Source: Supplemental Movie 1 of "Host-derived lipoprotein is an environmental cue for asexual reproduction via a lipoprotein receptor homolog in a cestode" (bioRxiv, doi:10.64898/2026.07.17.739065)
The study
The authors ask which host-derived factors influence asexual reproduction of the larvae (tetrathyridia), which live in the peritoneal cavity of intermediate hosts. They compare host species, culture larvae with different sera and serum fractions, and test a candidate parasite receptor.

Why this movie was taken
Tetrathyridia were inoculated into the peritoneal cavities of guinea pigs and mice, and parasites were recovered 1 month later. From the order in which the text cites the movies, this one shows larvae from guinea pigs and its companion, Movie 2, larvae from mice; the file's own caption gives only the movie number. It is a single view of pale larvae on a dark background, with no fluorescent marker or genetic treatment described. The microscope, medium, temperature, frame interval and playback speed are not stated, and the frames shown have no clock, scale bar or labels. The paper does not say which body parts are visible.

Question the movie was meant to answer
What do the shape and behaviour of larvae recovered from this host look like, for comparison with larvae from the other host?

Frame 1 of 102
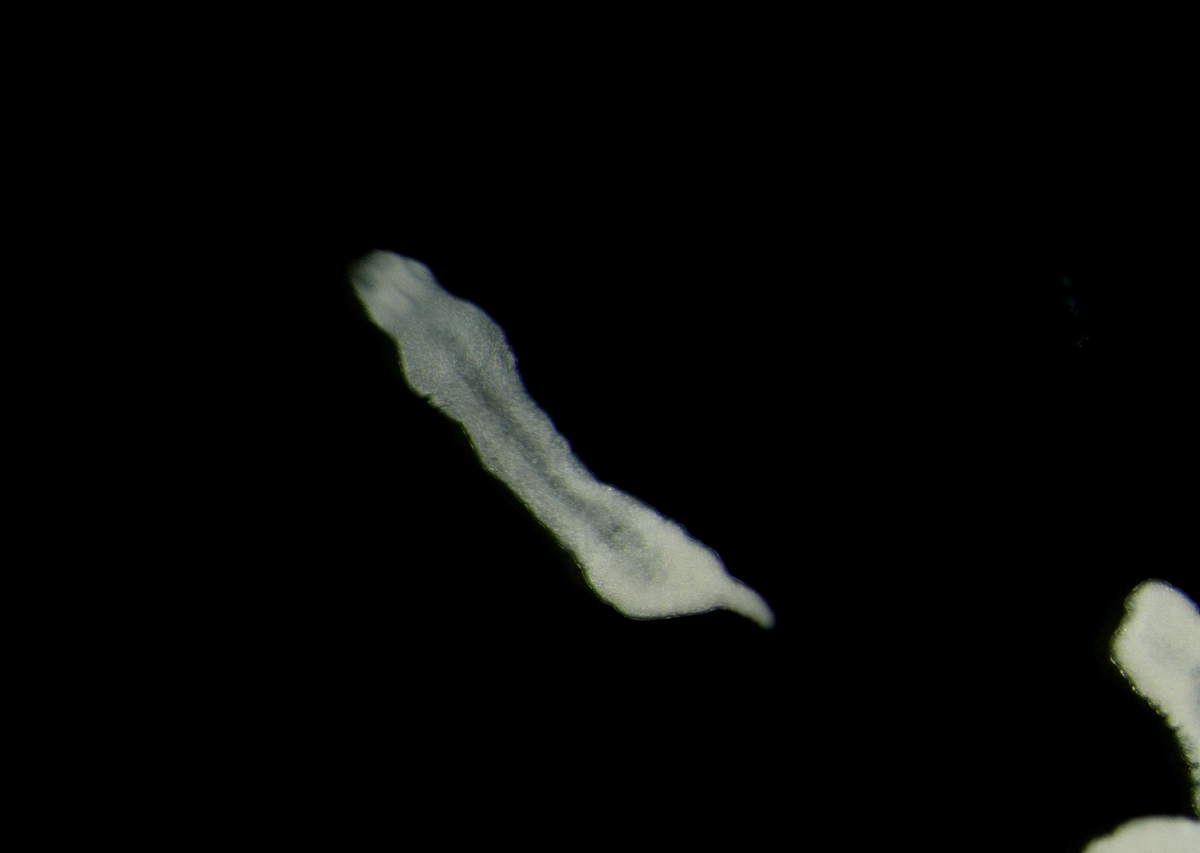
The animal is a tetrathyridium, the larval stage of a tapeworm: a solid, gutless body that absorbs nutrients through a living syncytial tegument. In this genus the scolex carries four muscular suckers. Circular and longitudinal muscles squeeze and shorten the soft parenchyma, which acts as a hydrostatic skeleton. *M. vogae* tetrathyridia are known to multiply asexually in the peritoneal cavity by lengthwise fission, which starts between the suckers (PMC2917415). The study asks which host factors permit this; here, larvae probably recovered from guinea pigs are being examined for form and movement.

The complete larva is elongated and appears unsplit, with one blunt end and one slender, tail-like end. The blunt end is probably the scolex, because its pale lengthwise streaks could be sucker walls, though they are too blurred to count. No second head or lengthwise cleft is evident. The body swells behind this end, narrows, then widens before the tail, as expected if muscle tone differs along its length, and its finely scalloped edges suggest folded tegument. The hind tissue scatters more light. It is probably thicker where it is contracted, and calcareous corpuscles, which are known to be most abundant at the hind end (PMC2917415), may add to this. The dark midline could be a core with fewer corpuscles, an internal channel or a surface groove, so it is not evidence of fission. Tissue from one or two neighbours is only partly in view, and one frame cannot show motility.

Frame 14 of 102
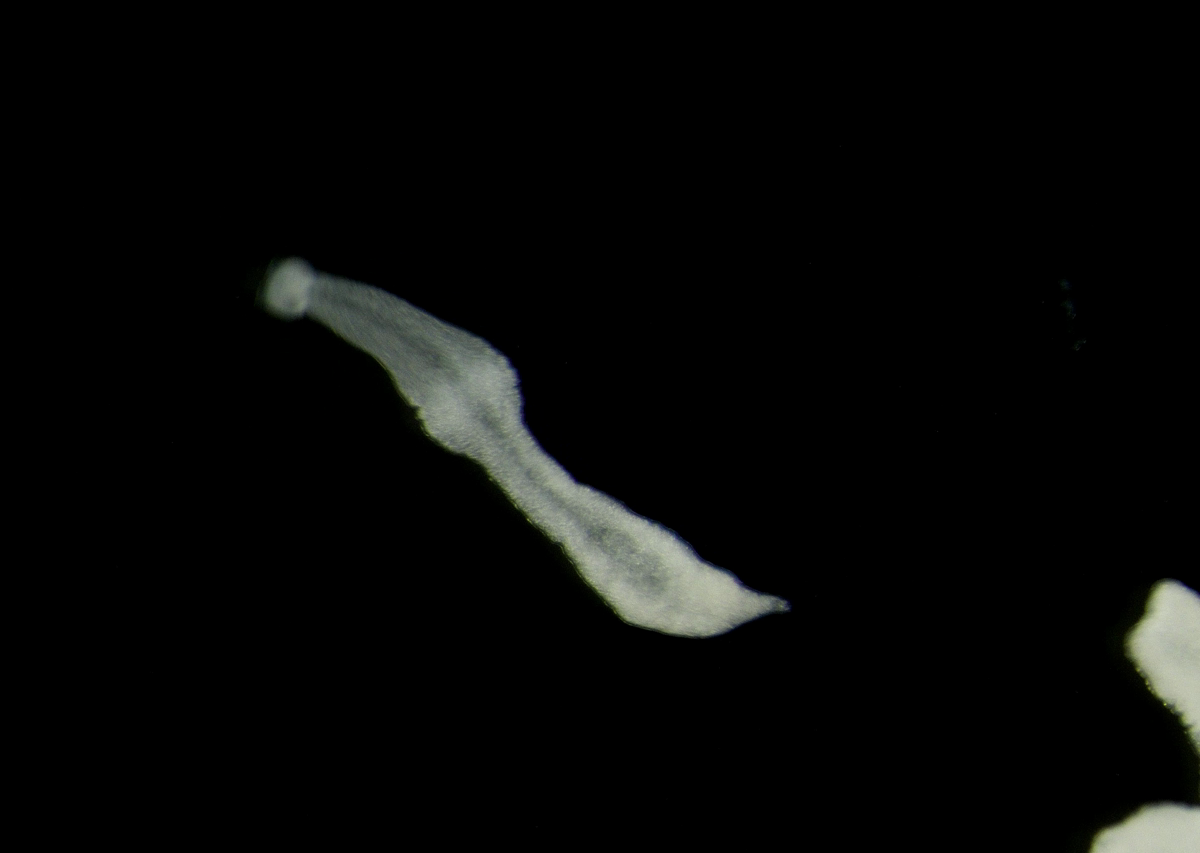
The larva is alive and its front end is probing: it shortens, curls to one side, then reaches out without carrying the hind body far. The forebody first draws back into the swelling, then its tip hooks sideways, probably because longitudinal muscles pull harder along one flank. It then unbends and extends well past its starting position, leaving the larva about a sixth longer than at the start. Because the parenchyma holds nearly constant volume, circular muscle squeezing probably drives this lengthening. The stretched forebody becomes slimmer and scatters less light, as thinner tissue would, while the region behind the swelling narrows and the tail shortens into a broader taper.

A rounded knob wider than the neck now caps the forebody, supporting this end as the scolex. A faint round pit on its near side is probably a sucker opening, although it is still blurred. The earlier streaks are weaker evidence for suckers than I suggested; they could have been folds in contracted tissue. The larva still shows one head end and no cleft, so these shape changes indicate muscular activity rather than division.

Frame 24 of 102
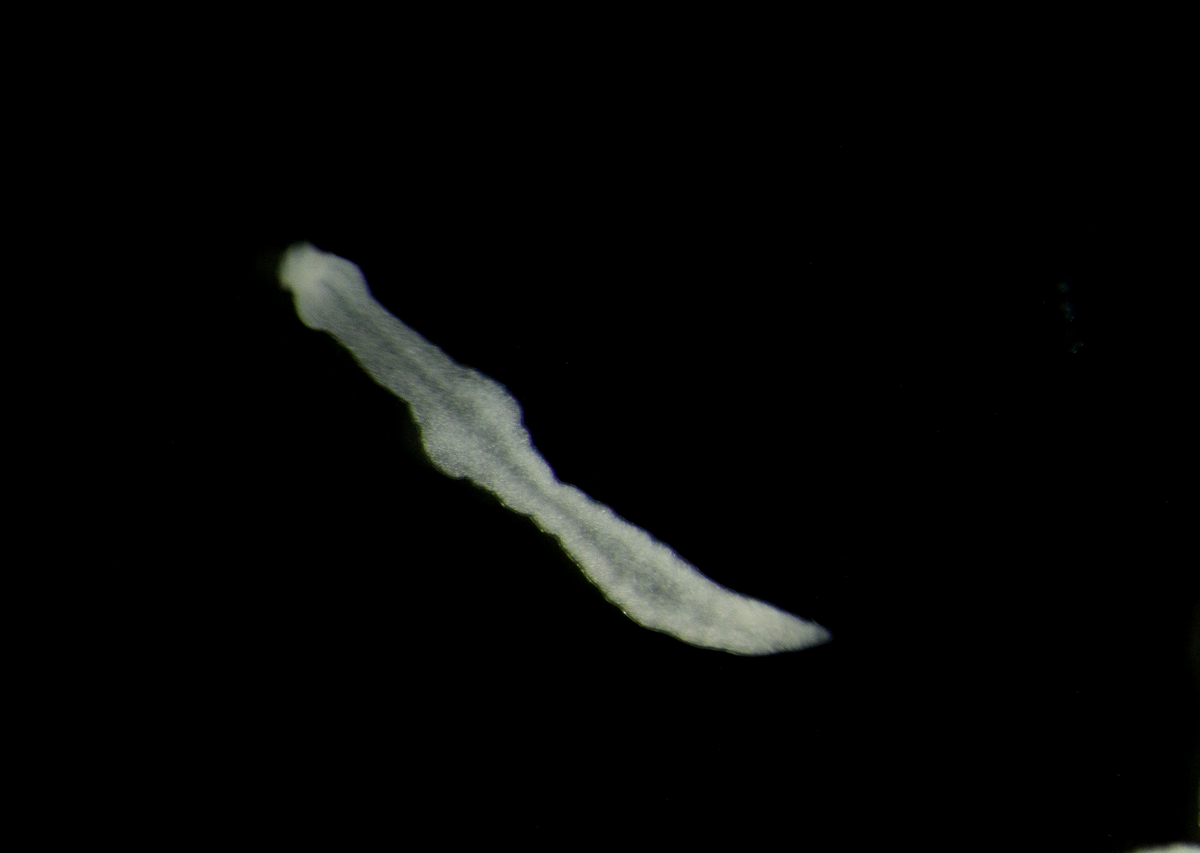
The larva is lengthening through its hind body while its head end changes shape, so different stretches of body wall are working semi-independently. The tail lobe slims, scatters less light and extends backward to a smoother point, as expected if circular muscles squeeze it while longitudinal muscles relax. The forebody loses its broad base, and the narrow waist behind the swelling becomes narrower and shifts rearward. Tissue volume is probably being redistributed, but this swelling barely travels, so I see no clear peristaltic wave or crawling yet.

The scolex turns a round, dark pit with a pale rim toward the viewer, beside a second rounded pad. These are almost certainly two of its four suckers, muscular cups seen face on, and they settle this end as the scolex. Side lobes then swell behind the suckers while the pits stay on the narrower tip in front. The lobes are therefore probably neck tissue bunched by local longitudinal contraction, not suckers flaring or a second scolex.

The neighbouring tissue withdraws while this larva stays in place, so stage movement is unlikely; it may be crawling, contracting or drifting. This larva remains single-headed and unsplit, and no cleft is visible between the two suckers.

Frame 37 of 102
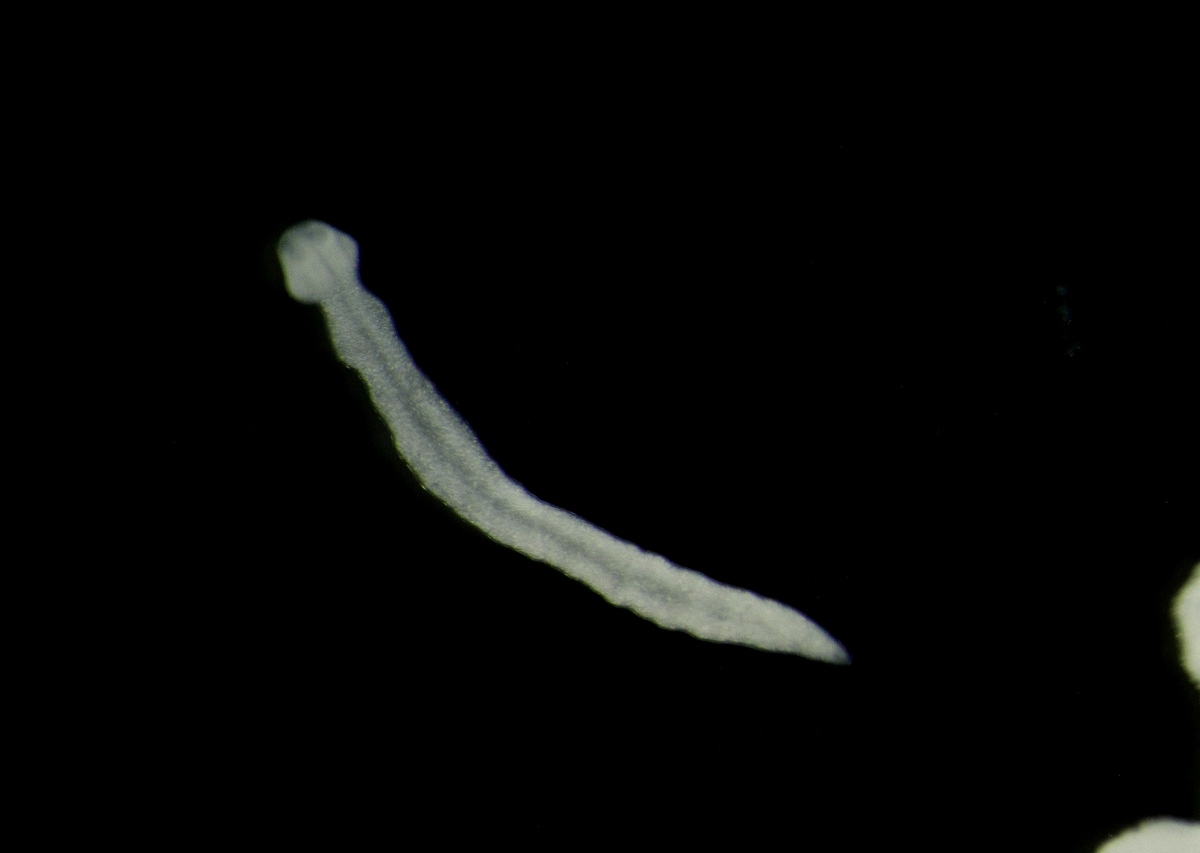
The larva pushes its scolex forward on a newly thinned neck, draws it back slightly, then settles into a long, nearly even body. The neck narrows and stretches first, probably squeezed by circular muscles, leaving a shoulder behind it that shrinks almost in place. The older mid-body swelling then flattens while the waist behind it fills out, as expected if contraction differences along the body wall even out. Both of these swellings dissolve where they are instead of passing along the body. The tail moves backward only a little, so this is still mainly reaching and reshaping, not sustained crawling.

As the scolex draws back, the head end broadens into a knob set off sharply from the body behind. Its front face carries two darker patches, probably suckers, while its broader rear part is more likely neck tissue newly bunched by longitudinal contraction. Two suckers in view fit one normal scolex with two more facing away.

The vanished waist was reversible muscle shaping, not transverse division; the larva still has one head and no split. Neighbouring tissue also re-enters the view.

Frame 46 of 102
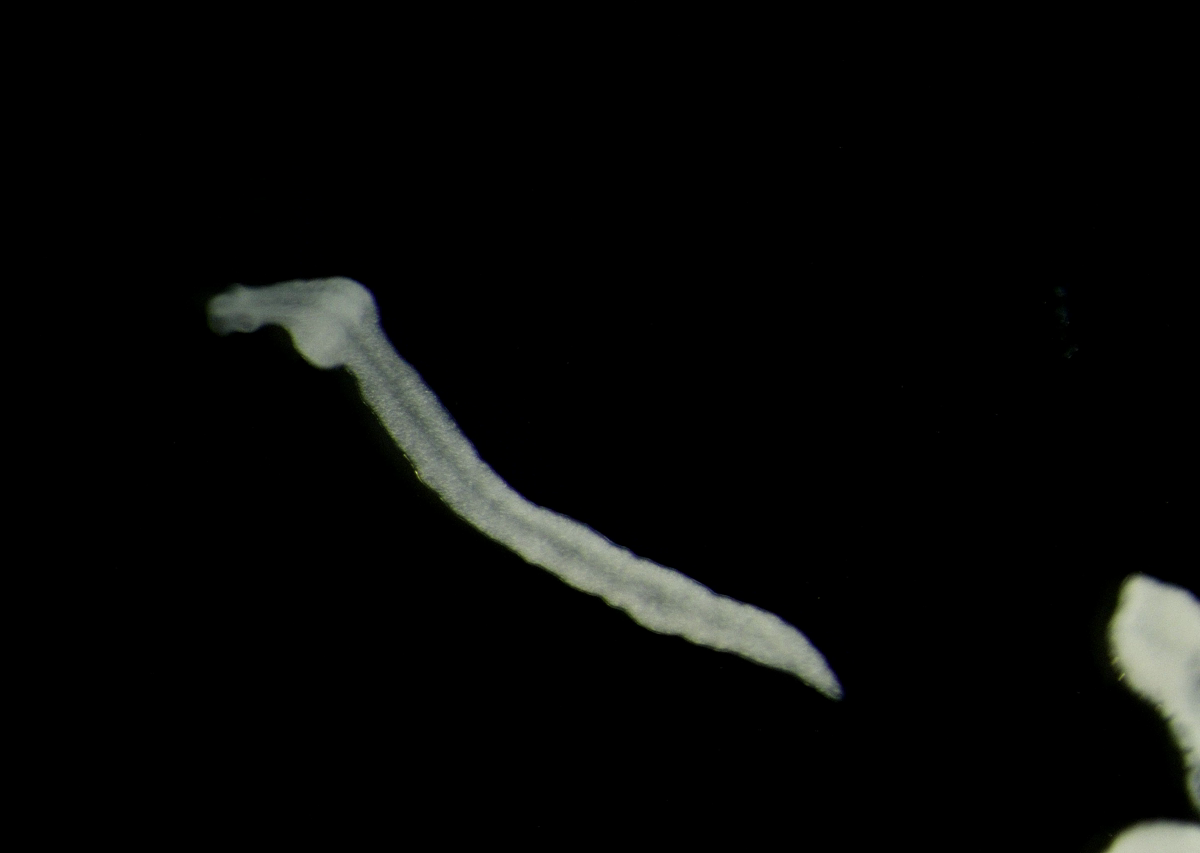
The larva pushes its scolex out ahead of the bunched neck and bends it sideways. The scolex forms the small front part of the knob and carries two dark pits side by side, almost certainly two suckers. It rides out on a lengthening, thinning neck, probably driven by local circular squeezing, until it turns and the pits are seen edge-on. Tetrathyridia are known to carry the scolex drawn into the forebody (PMC10748765), but here the suckers were already exposed at the front of the knob. The larva is therefore unbunching its neck, not turning an inverted scolex inside out.

The rear of the knob remains as a separate bulge. It widens and slips backward by a few percent of body length while the body behind it narrows a little. This could be a band of longitudinal contraction starting to pass backward, or tissue displaced as the neck lengthens.

The tail only curves, so this remains probing. A neighbour pushes a broad, finely wrinkled end into view, showing that it too is mobile. The main larva shows no cleft between its two visible suckers and no second head.

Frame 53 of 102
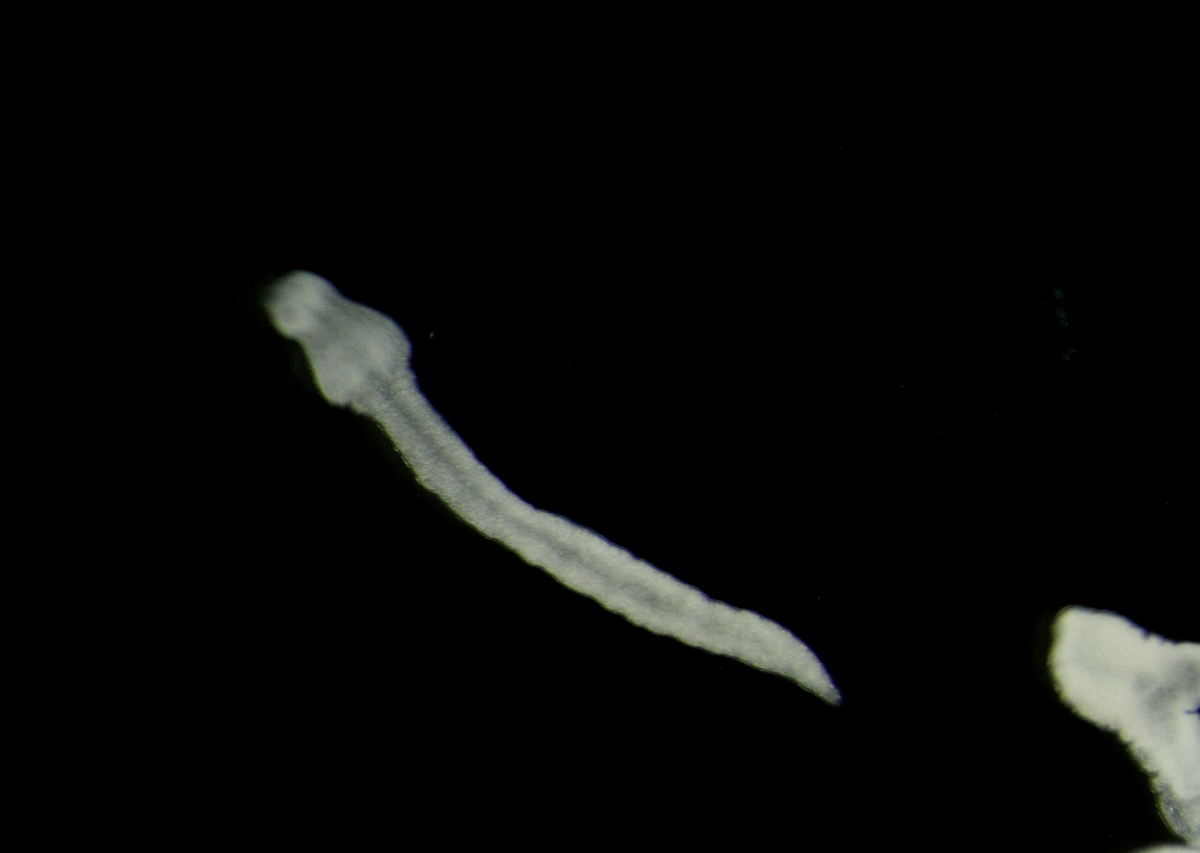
The larva completes its reach, then pulls the extended front end back and straightens it. The slender process shortens and thickens while its bend opens and the bulge behind it slides rearward. The tail tip stays almost fixed and the hind trunk keeps its length, so the shortening is confined to the front part of the body. Longitudinal muscles probably contract there, more evenly on both flanks than during the bend, and packing the same tissue into less length would widen it. Fine crosswise wrinkles on the bulge fit tegument folding as the body wall shortens.

The scolex rolls as it returns, showing a round, pale-rimmed pit beside a second pad. These are probably two suckers seen face on, so the scolex has not been withdrawn or inverted. The bulge behind it carries no such pits, which fits bunched neck.

The neighbour pushes farther into view, its margin still wrinkled. It now appears to fork at the edge of view, but a folded body or two overlapping larvae could look the same, so this is not evidence of division. The main larva remains unsplit.

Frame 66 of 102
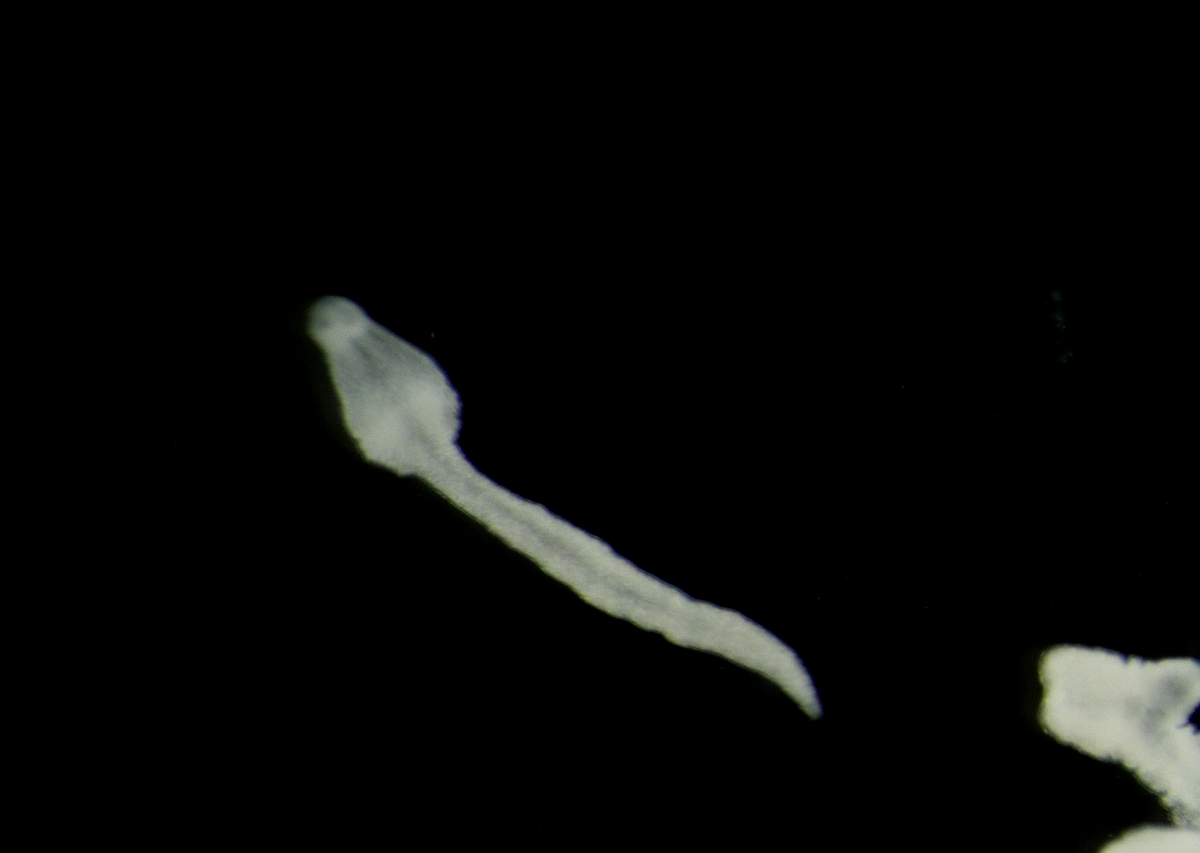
The larva draws its scolex back until it sits flush with the tapered forebody, then pushes it out again. Two dark sucker pits stay visible side by side at the front, so the neck is shortening behind the scolex without swallowing it. The pits then lengthen as a narrow cone emerges, and turn out of view as the tip rounds into a small knob. Withdrawal probably uses longitudinal muscle, and re-extension circular squeezing of the forebody. Lengthwise streaks converging on the tip could be muscle bundles or tegument folds under tension.

The bulge meanwhile widens and lengthens, its rear shoulder moves backward and the stretch of trunk behind it shortens. That trunk becomes slightly narrower, not thicker, so its tissue is not simply being compressed lengthwise. More probably, a band of longitudinal contraction is spreading backward and taking trunk tissue into the bulge. The tail tip curls and shifts only slightly forward, without sustained crawling.

The neighbour's blunt end flattens and gains a shallow central dent. This could be puckering, a retracting scolex or a closing pore at the hind end; it is too shallow to call a fission cleft. The main larva remains unsplit, with no cleft between its visible suckers.

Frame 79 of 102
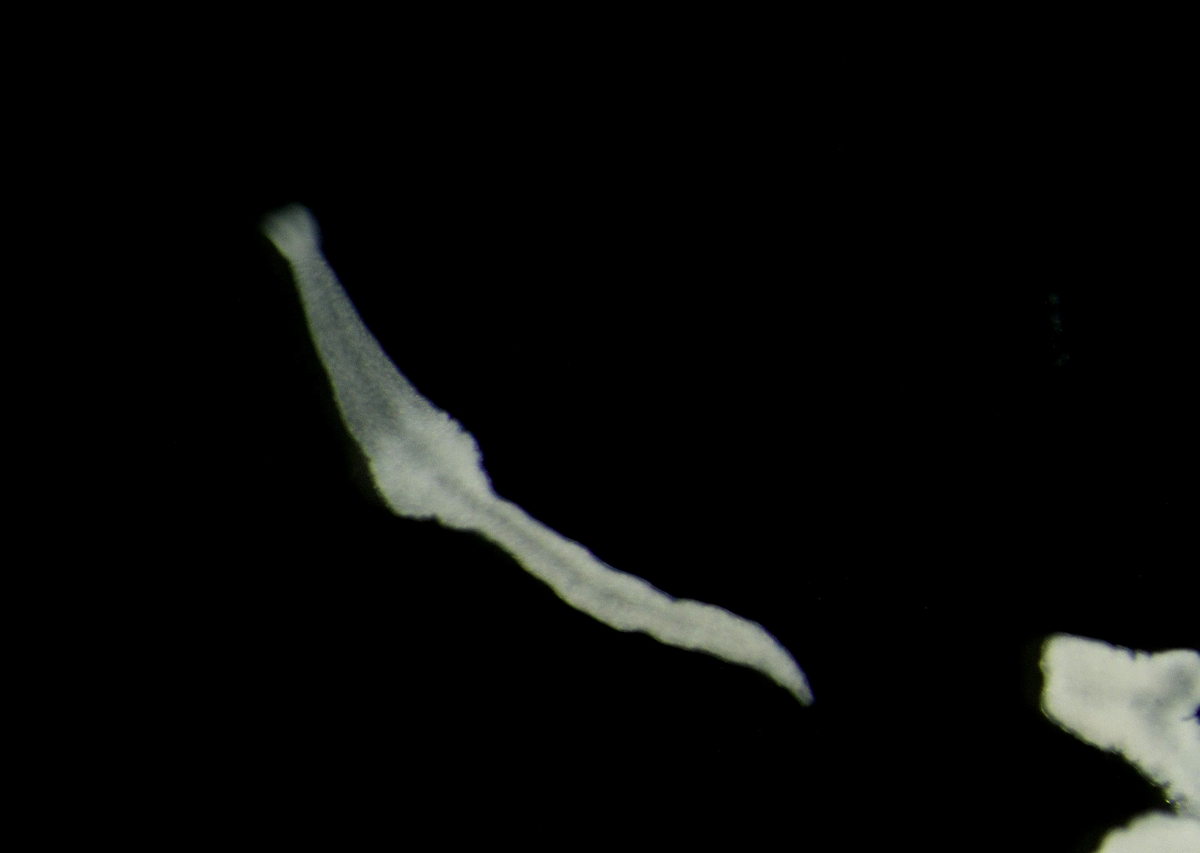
The larva drives its forebody into a long reach, drawing out tissue that was packed in the bulge. The scolex first swings to one side and back as the neck forms. Extension is then fastest late in the interval, peaks, and has just begun to reverse. The forebody narrows into a translucent cone, its lengthwise streaks fading, as expected if circular muscles squeeze while longitudinal muscles relax. The remaining bulge stays dense and finely wrinkled, probably because longitudinal muscle there is still contracted.

The bulge also slides rearward while the trunk behind it shortens without thickening and the tail tip creeps slightly forward. Since the bulge appeared just behind the scolex, the share of the larva's outline lying ahead of it has grown from about a twentieth to two fifths. Tissue is therefore passing forward through the bulge, as in a contraction wave travelling backward along the body. In crawling worms such a bulge can grip a surface; here it slips, so the wave reshapes the larva with little crawling.

At the tip, two dark sucker pits show on the knob as the neck stretches. At full reach the scolex flares wider than its neck, with a shallow notch between them that fits the rims of paired suckers. The larva shows no deepening cleft or second head; its neighbour barely changes.

